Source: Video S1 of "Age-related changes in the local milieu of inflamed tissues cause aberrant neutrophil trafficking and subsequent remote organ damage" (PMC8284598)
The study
The authors use confocal intravital microscopy in living, anaesthetised mice to ask whether age affects how neutrophils interact with and cross the walls of small veins in inflamed tissue.

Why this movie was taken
It is the young-animal example (young means 2-4 months). It shows a post-capillary venule in the cremaster muscle of a Lyz2-EGFP-ki mouse, inflamed by local injection of IL-1β. Green: GFP-bright neutrophils (monocytes and macrophages are GFP-dim in this line). Magenta: endothelial cell junctions, labelled in vivo with a non-blocking AF555 anti-CD31 antibody. Vessels were generally rendered as lengthwise half vessels. The movie includes magnified views from the luminal (inside) and abluminal (outside) sides; one neutrophil was isolated digitally from the others with an Imaris isosurface. Z-stacks were typically taken every 1 min; the caption gives a 19 min time frame. The clock in the last frame reads 00:31, probably hours:minutes. Scale bar 20 µm in that frame; it may differ in magnified views.

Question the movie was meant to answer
How does the isolated neutrophil move relative to the endothelial junctions over time, and where is it at the end?

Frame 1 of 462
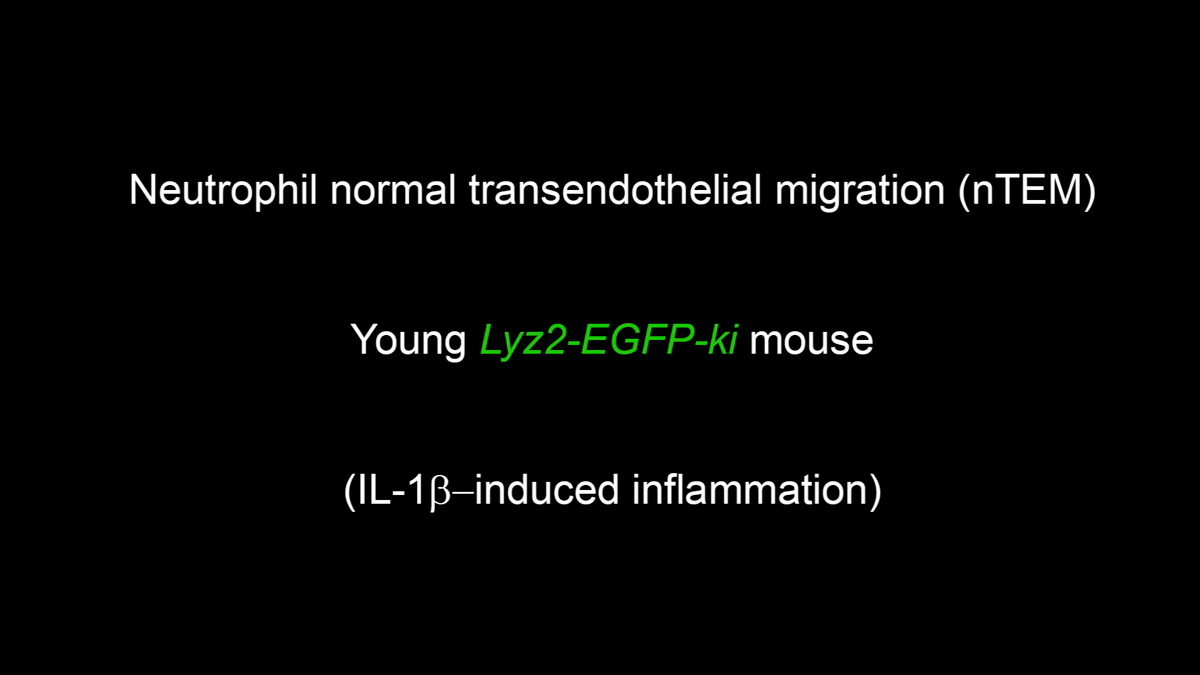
The system is the wall of a post-capillary venule in a living mouse's cremaster muscle, where neutrophils leave the blood during inflammation. Endothelial cells line the vessel and meet at junctions held by adhesion molecules including CD31 and VE-cadherin; pericytes and a basement membrane lie outside them. From other work, IL-1β makes venular endothelium display selectins, ICAM-1 and chemokines. Neutrophils then roll, arrest through β2 integrins, crawl over the luminal surface and usually squeeze between endothelial cells, whose junctions open briefly and reseal behind them. Chemokines held at the junctions help keep this passage one-way, and some neutrophils that enter a junction nevertheless return to the lumen.

Here, Lyz2-EGFP marks neutrophils brightly, and the anti-CD31 antibody outlines the junctions without blocking CD31, so a cell's position can be judged as luminal, within the junction or abluminal. The test is whether one tracked neutrophil in a young animal completes the crossing, giving a reference for aged vessels.

No cells are visible yet: the opening card only identifies a young, IL-1β-inflamed reporter mouse and names the event "normal transendothelial migration". That is the authors' classification, so the crossing and its direction still have to be shown by the coming frames.

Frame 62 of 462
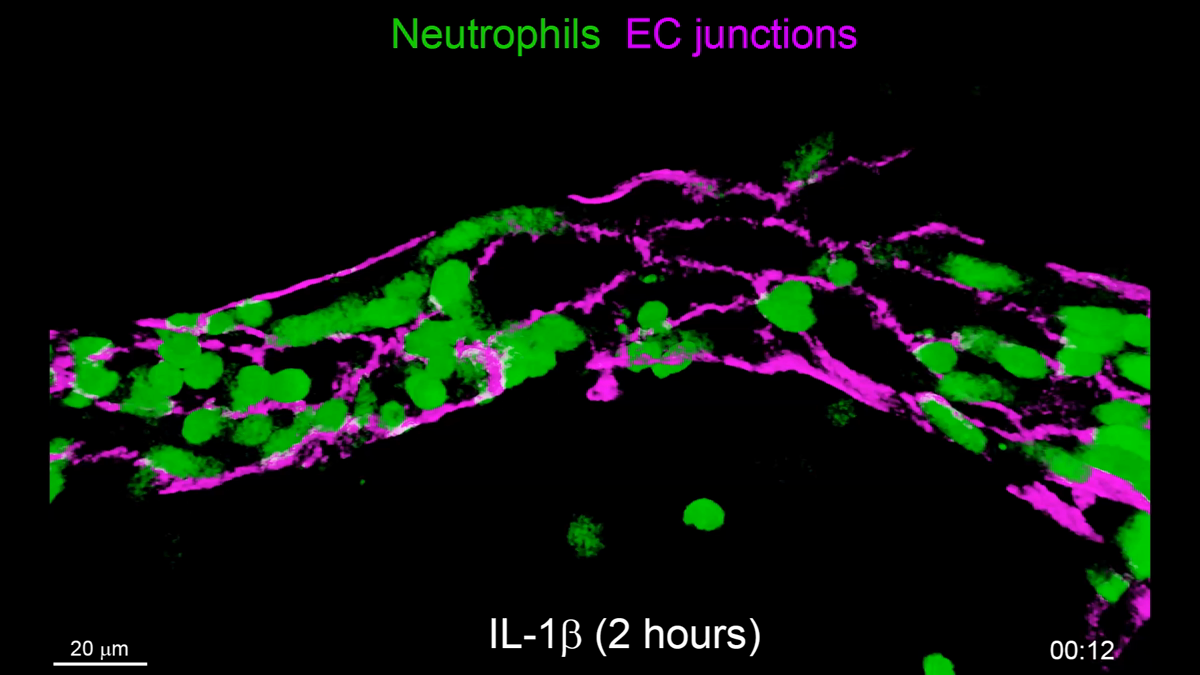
The venule is in the recruiting phase: about two hours after IL-1β, according to the label, its wall holds dozens of neutrophils. This density fits an endothelium displaying adhesion molecules and chemokines, which probably arrest cells faster than they can cross. Many neutrophils are compact and rounded, while others look stretched along the vessel, as crawling or squeezing cells do, although the longest profiles may be several cells in a row.

CD31 outlines elongated endothelial cells, and many neutrophils lie on or beside these borders, where paracellular crossing would begin. Near the densest cluster a thick CD31 border curves around neutrophils, perhaps a junction being deformed, but overlap in this projection cannot show that a cell is inside it. A few neutrophils already lie outside the vessel, so some had probably crossed earlier, here or nearby.

This is the first view of the tissue, so it shows no movement, and the tracked neutrophil is not yet singled out. The clock reads 00:12; 00:31 is 19 minutes later, matching the caption.

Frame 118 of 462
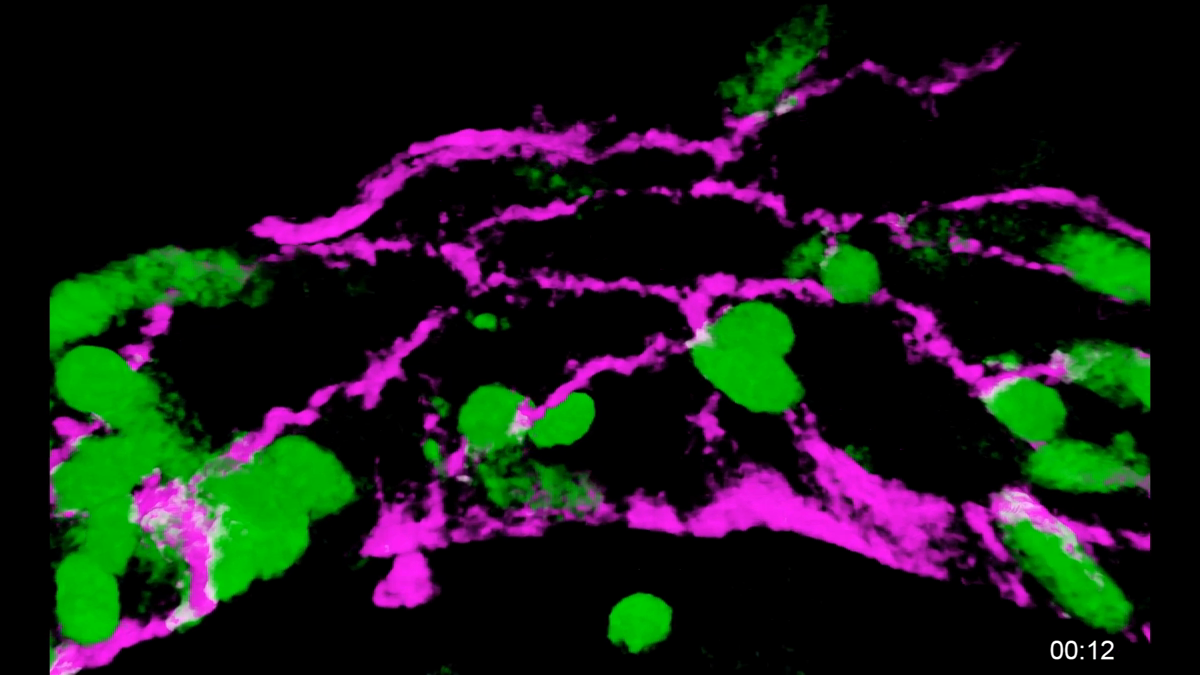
The tissue has not moved on: the clock stays at 00:12 while the view enlarges and tilts, so shifts between cells are parallax at one time point, not crawling or crossing. The new angle does help place neutrophils relative to the wall.

In mid-venule, one neutrophil body, or two touching cells, sits beside a corner where several CD31 borders converge. In other venules, such multicellular corners are favoured exit sites, probably because the junctional seal is more easily parted there. Nearby, two rounded bodies that partly overlapped other cells now separate on either side of a CD31 border's end. They could be two cells flanking the junction or two parts of one cell squeezed through it; this view cannot decide.

The thick CD31 border still lies across the dense cluster after the tilt, which supports close contact but not passage. The neutrophil to be tracked has not been isolated, although the enlargement suggests it is in this region.

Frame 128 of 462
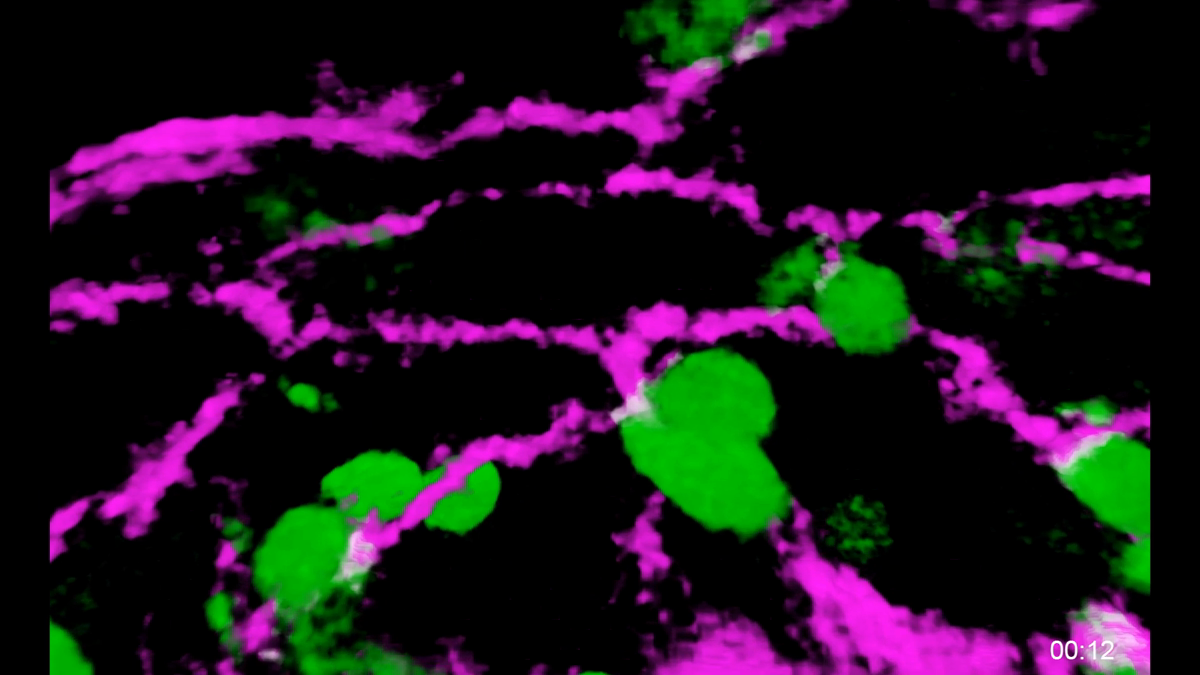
The tissue is still held at one moment, with the clock at 00:12 while the view keeps enlarging and tilting, so no neutrophil has moved and no junction has opened. The changing angle does revise one reading: the "two bodies" flanking a CD31 border are at least three lobes, because another emerges between them as the view tilts. The border now passes in front of part of this group, so the neutrophils lie at different depths around one junction. They could be neighbours gathered at a shared exit site, or include one cell constricted within the junction; a visible pore in the CD31 line would favour the second, and none is clear.

The two-lobed neutrophil body remains against the multicellular corner from this angle too, which strengthens the case for true contact there. The close framing makes it, or the nearby group, a likely candidate for tracking, but neither has been isolated, and which face of the wall is being viewed remains uncertain.

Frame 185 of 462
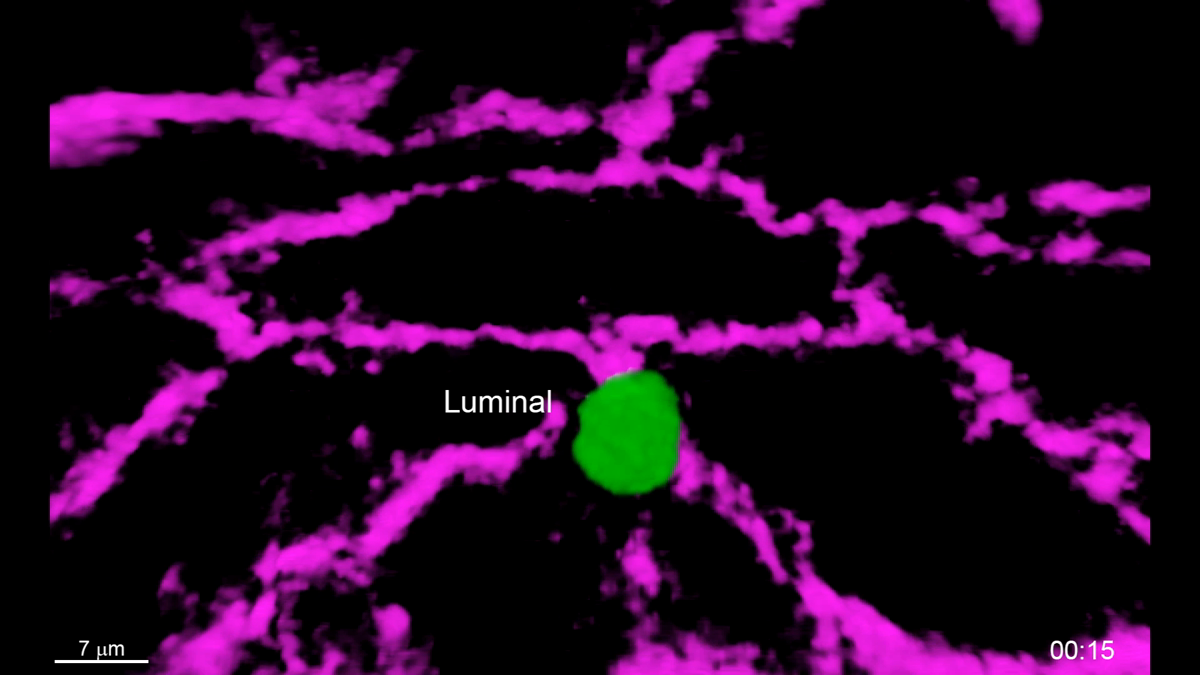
The tracked neutrophil is repositioning itself over the multicellular corner, as expected of a cell locating or starting to enter an exit site. Between 00:12 and 00:15 it shifts about 5 µm relative to the corner: first it lies to one side with a tapered end touching the CD31 borders, then its body sits where they converge. That slow, short movement resembles probing more than crawling along the vessel.

Its visible profile also shrinks from roughly 11 µm across to 8 by 9 µm. The cell may simply have rounded up, or part of it may have begun sinking between the endothelial cells. The CD31 border on one side now stops just short of it, which could mean the junction is parting, but the body hides the corner and no pore is visible.

The view is now labelled luminal. The "two-lobed" body was evidently treated as two touching cells, with the neighbour, like the other neutrophils, removed digitally rather than departing.

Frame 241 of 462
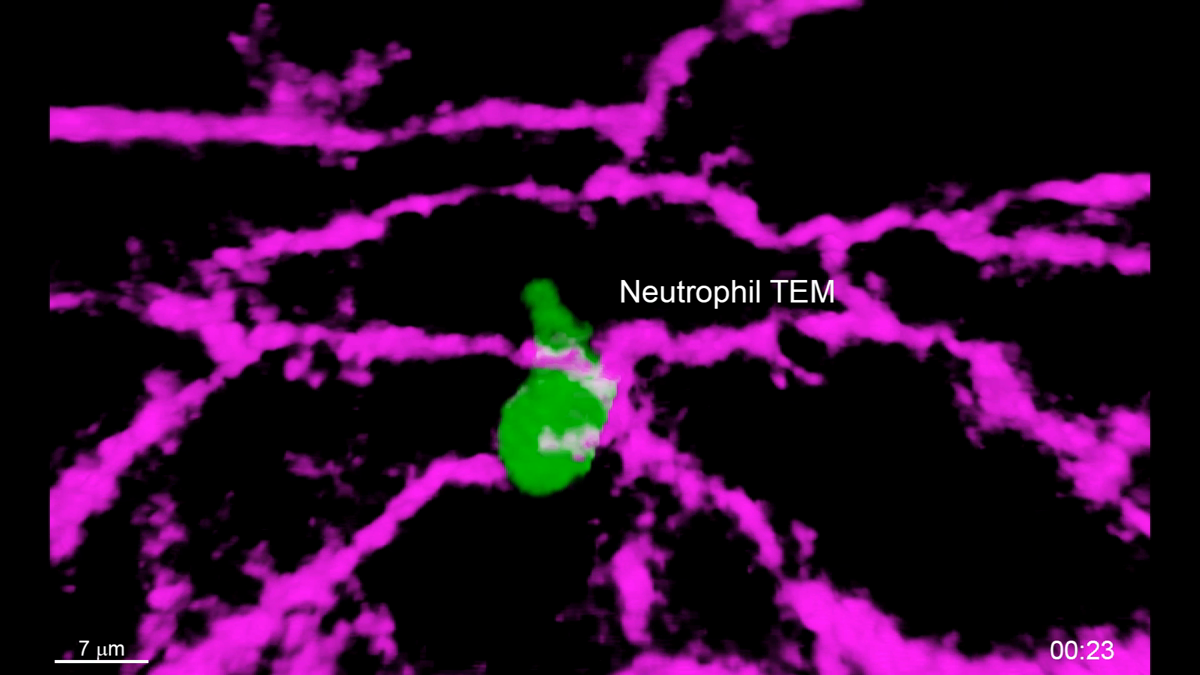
The neutrophil is squeezing through the endothelial corner. At 00:16 it pushes out a second lobe beside the end of the CD31 border that had stopped short, and by 00:17 it is a dumbbell pinched at the corner. The new lobe then grows as the original one shrinks to a remnant by 00:20, and by 00:21 none is left on the starting side. Such a transfer within about five minutes fits a cell threading through a narrow pore, probably driven by front adhesion and rear actomyosin contraction.

Pale patches where CD31 overlaps the new lobe suggest that it lies beneath the junction in this luminal view, though overlap alone cannot prove depth. The gap noted earlier now looks more like a real parting, and the rounded body at 00:15 was probably still mostly luminal. The authors label this phase "Neutrophil TEM".

From 00:21 the cell extends a narrow process, which by 00:22 reaches about 6 µm past the adjoining border; the same cell shape is still shown at 00:23. CD31 signal lies across its neck, which favours subendothelial spreading over a second crossing. The surrounding junctions keep their layout, so the opening is local.

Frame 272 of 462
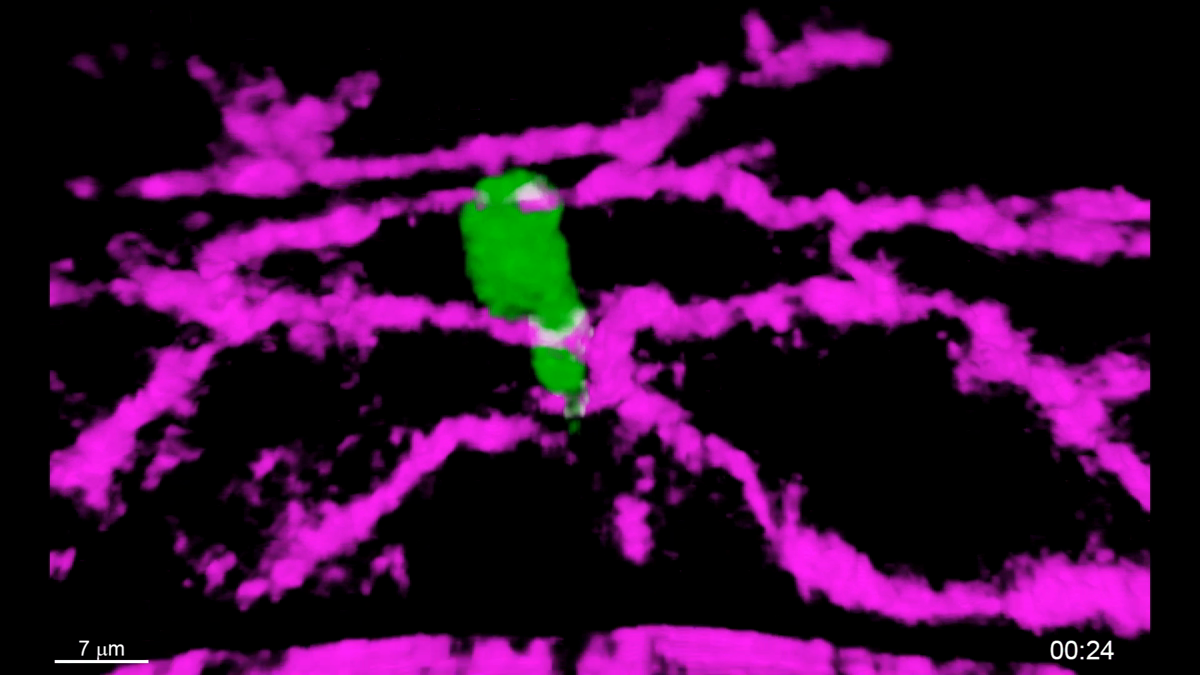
The neutrophil shifts most of its body past the adjoining CD31 border as it nears the end of transmigration. Up to 00:23 the bulk is shown as a rounded lobe at the corner; at 00:24 the narrow process has filled into a front about 12 µm long and 7 µm wide, and the old lobe has shrunk to a slim rear with a thread-like tail. The shape is not updated at 00:23, so the change may have taken up to two minutes. The tip also advances about 8 µm, to the next border, so the cell crawls forward as its cytoplasm, probably with the nucleus, flows into the front. Rear actomyosin contraction could help, with the tail the last part to detach.

CD31 crosses the narrow neck on the side facing the viewer. The cell could be bent beneath that border or gripped in a pore within it, and this luminal view alone cannot separate the two. A strand of CD31 also meets the tail beside the corner where the cell entered, probably its last hold on the exit site. CD31 covers only part of the front at the next border, leaving its depth unsettled. The clock then holds at 00:24, and the later tilt adds no movement.

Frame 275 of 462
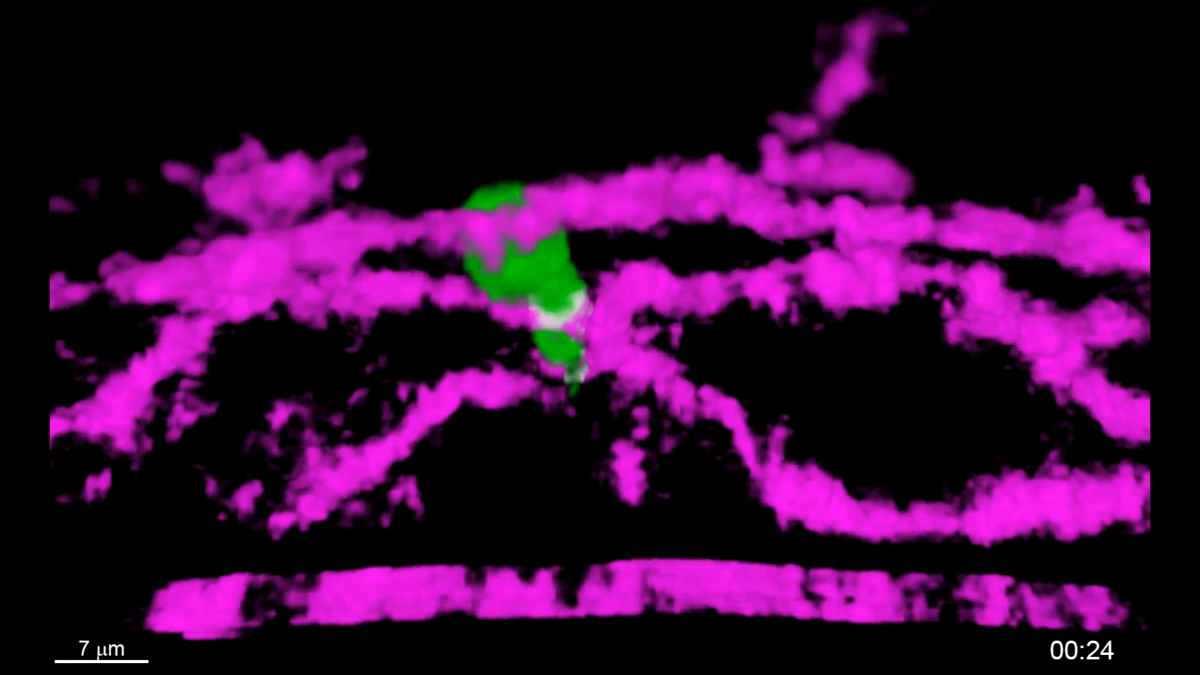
The neutrophil still has its tail at the exit corner: the clock stays at 00:24, so only the viewpoint has changed and the cell's apparent shortening is foreshortening, not retraction. The rotation does test which contacts with CD31 are real. At the neck, CD31 signal stays aligned with the constriction as the view tilts, so the cell is probably pressed against that border rather than merely overlapping it in projection. A pore lined by junctional CD31 would look like this, but so would a cell that has already crossed at the corner and is squeezing beneath the next border. Whether CD31 also runs across the far face of the neck would tell them apart.

The front behaves differently. A separate CD31 border that ran beyond the tip now slides across it, while the tip still shows past its far side. This border therefore lies at another depth on the curved wall, and its covering the front does not show that the cell has gone beneath it. Which side the front occupies needs a clearer edge-on or abluminal view.

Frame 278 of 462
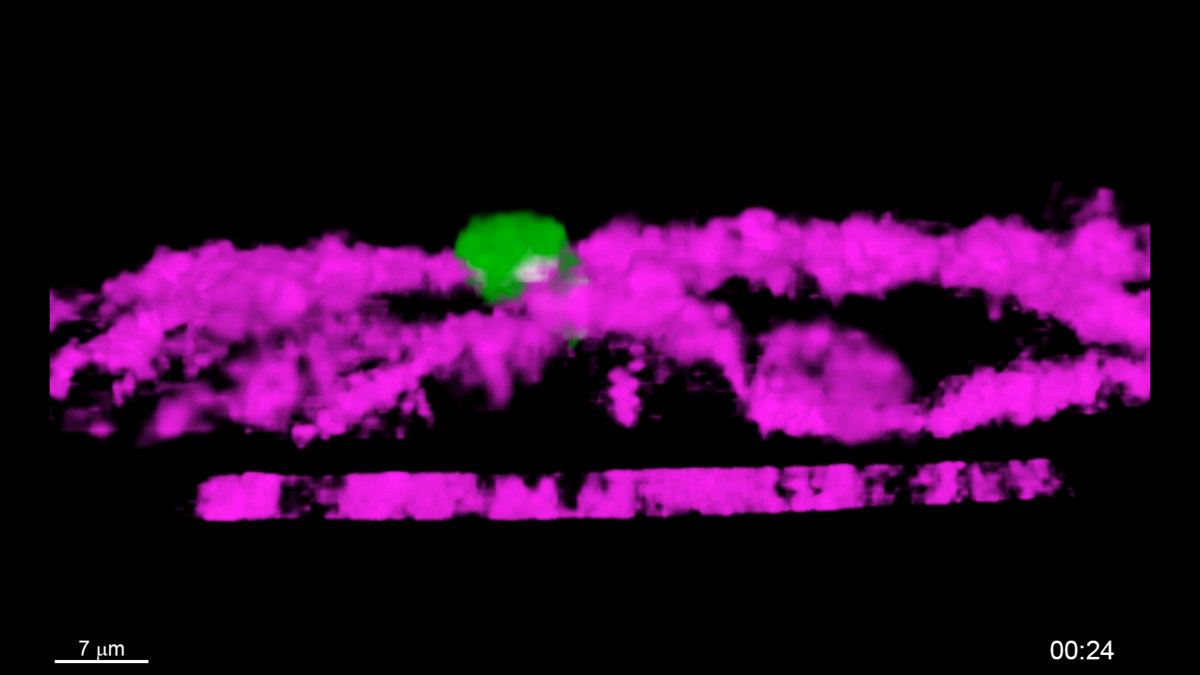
The neutrophil is still attached at its exit corner at 00:24, and the turning view gives the best evidence so far that its large front lies outside the endothelium. As the vessel approaches edge-on, a CD31 border first crosses the bulky front. The front then emerges as an uncovered dome about 8 µm wide on the outer side of the wall, while the slim rear disappears behind junctional CD31 and only a trace of its tail shows toward the lumen.

The hidden rear does not by itself place it on the luminal face. Edge-on, several borders of the curved wall stack up in front of it, so CD31 from elsewhere could cover it whichever side it occupies. What the view supports is an outward direction, with the front leading and the thread-like tail trailing on the lumen side.

Bright CD31 overlap persists where front meets rear, fitting close contact between the neck and a border. The rounded CD31 mass now overlying a neighbouring endothelial outline is vessel structure brought forward by rotation, not a new bulge.

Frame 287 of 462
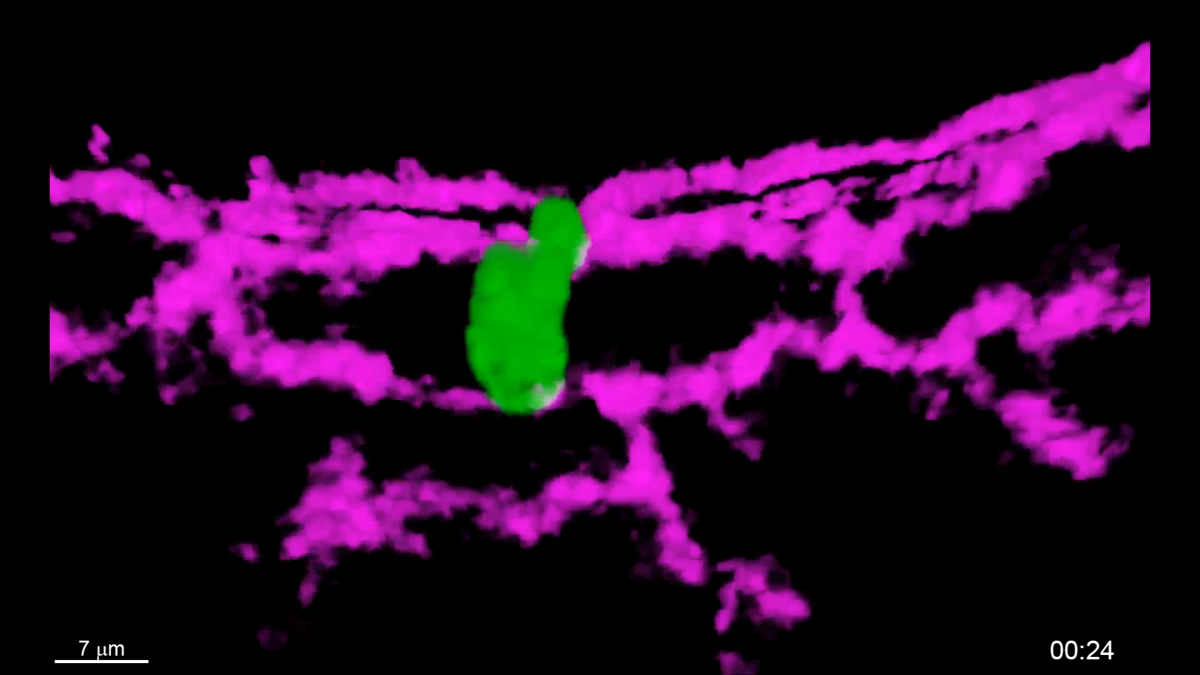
The neutrophil is almost entirely outside the endothelium at 00:24, and the turning view now strongly supports outward passage. Past edge-on, the opposite face of the wall comes into view, and the front lies uncovered as a body about 13 µm long and 7 µm wide. It now hides the CD31 borders that partly covered it from the luminal side, apart from a pale patch at its tip. That reversal is what an abluminal front should give, although this view carries no "abluminal" label.

A smaller lobe, about 4 µm wide, continues past the border that had crossed the neck. It matches the slim rear in width and in position along the vessel, so it is probably that rear seen from outside. CD31 signal touches one flank of the neck but does not cross its outer face, as the far rim of a surrounding pore should. The cell therefore probably runs beneath this border, having crossed at the corner, rather than being gripped within it.

Only the thread-like tail is hidden. It presumably still passes through the corner, and full detachment remains to be shown.

